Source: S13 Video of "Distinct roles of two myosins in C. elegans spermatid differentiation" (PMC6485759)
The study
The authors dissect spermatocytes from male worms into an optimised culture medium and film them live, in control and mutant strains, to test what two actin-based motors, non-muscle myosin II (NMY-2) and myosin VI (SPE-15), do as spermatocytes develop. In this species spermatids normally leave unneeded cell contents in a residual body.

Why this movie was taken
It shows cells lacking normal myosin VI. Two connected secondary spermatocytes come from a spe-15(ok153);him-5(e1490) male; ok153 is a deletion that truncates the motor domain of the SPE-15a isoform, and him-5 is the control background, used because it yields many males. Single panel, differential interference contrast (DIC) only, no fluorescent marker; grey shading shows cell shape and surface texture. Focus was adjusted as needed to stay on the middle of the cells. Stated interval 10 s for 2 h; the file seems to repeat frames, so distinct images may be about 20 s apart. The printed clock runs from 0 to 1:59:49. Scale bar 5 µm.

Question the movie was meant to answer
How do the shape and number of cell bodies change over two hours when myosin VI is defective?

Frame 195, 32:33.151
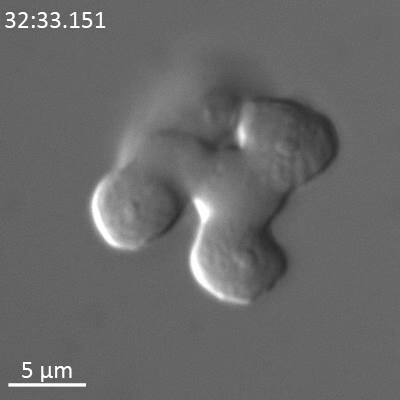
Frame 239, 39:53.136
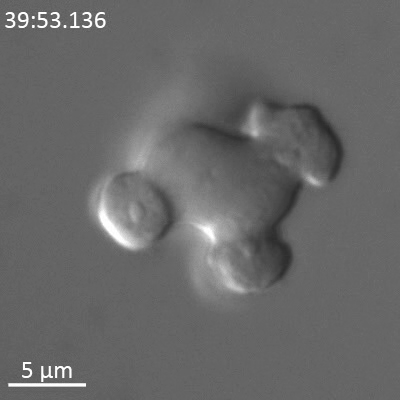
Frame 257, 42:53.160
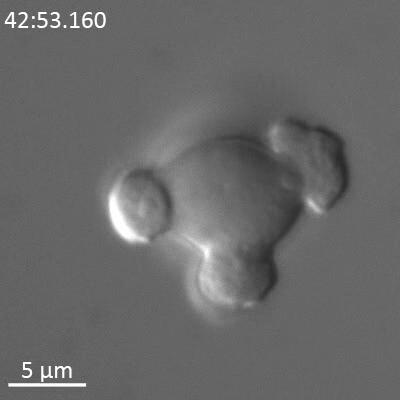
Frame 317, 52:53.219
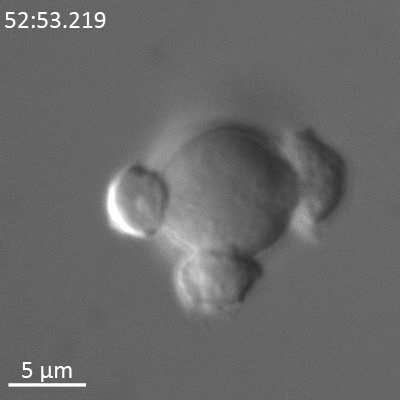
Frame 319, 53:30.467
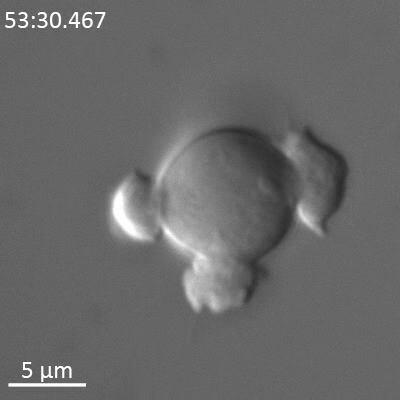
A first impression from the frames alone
The partition may form on the wrong side of a probable nucleus, rather than the nucleus migrating out of the spermatid. Seen: a round spot about 1 µm wide lies mid-lobe at about 31-35 min, sits on the residual body boundary by 38-40 min, and is on the residual body side by 41-53 min. Over the same time the lobe's outer edge stays roughly in place while the smooth compartment advances and the granular content thins into a cap. The spot seems to move little compared with that boundary (read by eye from the frames). Inference: the boundary may sweep past a poorly anchored nucleus, leaving a spermatid with no nucleus. This differs from the notes, which have the nucleus sliding out. The lagging sister's spermatid keeps its spot over the same time, so loss is not uniform within one cluster. The spot's identity is unproven.

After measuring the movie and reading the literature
Probable nuclei leave unsealed mutant sperm buds
In one cluster of worm sperm buds with defective myosin VI, the probable nuclei of two of three visible buds end up in the central waste compartment, because its edge advances up the bud and because the nucleus also moves inward through a neck that has not closed.

Limits first: this is one cluster filmed in DIC, with no DNA label and no depth data, and none of five other movies opened combines this single mutant with a nuclear marker. That the spots are nuclei is inferred.

Normally a worm spermatid keeps its nucleus and pinches off from a residual body. Here, with defective myosin VI, the probable nucleus of one bud ends up on the residual-body side. The first reader proposed that the boundary sweeps past a nucleus that hardly moves.

The upper-right spot and its change of side are real. Up to about 41 minutes the reader is right: the spot stays 2.8-3.0 µm from the outer edge while the bud loses about 0.7 µm at its base. The crossing itself, over the next four minutes, is different. The spot goes from 0.74 µm outside the neck to 0.79 µm inside it, its distance from the outer edge rises from about 3.0 to 4.15 µm (3.2 to 3.9 on the cautious measure), and the bud shortens by only 0.35 µm. It also nears the sister cell's spot (10.4 to 9.1 µm). Boundary and spot contribute about equally overall.

Two other buds were measured. In the lower one the boundary does most of the work: the neck line closes 2.3 µm onto the spot by frame 275 while pole distance is flat within noise. The spot is on the residual-body side by frame 387, after a gap in tracking. This counts against my first reading and for the reader's. In the left bud the boundary advances from 2.9 to 1.3 µm, but the spot stays put through frame 309. So the boundary advances in 3 of 3 buds, 2 of 3 spots cross, and clear inward movement at crossing is seen in 1 of 2.

'Partition on the wrong side' still overstates it. The necks are about 3 µm wide when the spots pass, and the buds later merge into one body with about three round spots.

The main event is in the source paper. In spe-15(hc75), histone-marked nuclei pass open actin gaps into the residual body, with 0 of 36 necks sealed. Other panels show nuclei at the boundary, and 59 of 59 residual bodies contained nuclei. The text invokes failed cytokinesis and retraction. What the paper does not separate is edge from nucleus. One of four released mutant cells in Fig S3B shows no DNA spot, a lead only. A histone and membrane z-stack in spe-15 mutants would settle it.

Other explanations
1. Boundary sweep alone past a near-stationary nucleus (first reader). For: fits the lower bud through f295 and the upper-right bud through f243. Against: upper-right spot moves 0.7-1.2 µm from the pole at crossing and further inward by f345. ~0.2 as sole mechanism across buds.
2. Sliding alone past a stationary boundary. Against: boundary advance in 3 of 3 buds. ~0.03.
3. Projection or rotation. For: rotation and contrast loss at f247-313, no z data. Against: spot and RB rim sharp together at f319, spot deep inside the RB outline to f549, shrinking spot-to-spot distance. ~0.07.
4. Spot is a granule or vacuole. For: DIC only. Against: one ~1 µm spot in each of 3 lobes in view and about three in the merged cell. ~0.1 (overlaps the others).

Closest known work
PMC6485759 (opened, source) is nearest: same gene, nuclei in RBs through unsealed necks. Left as new: only the per-bud split between boundary advance and spot movement, in one cluster. PMC8021524 (opened at C. elegans passages, review): spe-15 in segregation and cytokinesis; no nuclear tracking in passages read. PMC11040104 (opened at passages): cites Kelleher 2000 for gross RB/bud defects; no nuclear movement in passages read. Kelleher et al. 2000 was not found in the searches and is unchecked.

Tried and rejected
Raw tracker coordinates (offset; replaced by dipole fit). A single neck-perpendicular axis alone (cap rotates; checked with ray fan and spot-to-spot distance). Left track after ~f307 (correlation 0.13 at f319). First lower-bud measurement failed on a threshold and was redone. My earlier suggestion that anchoring differs between buds was dropped: the left sister lags, so timing explains it as well. Permanent nucleus-free spermatid rejected here: the upper-right cap fades into the RB by ~f549-569. S10 and S12 lack a nuclear marker.

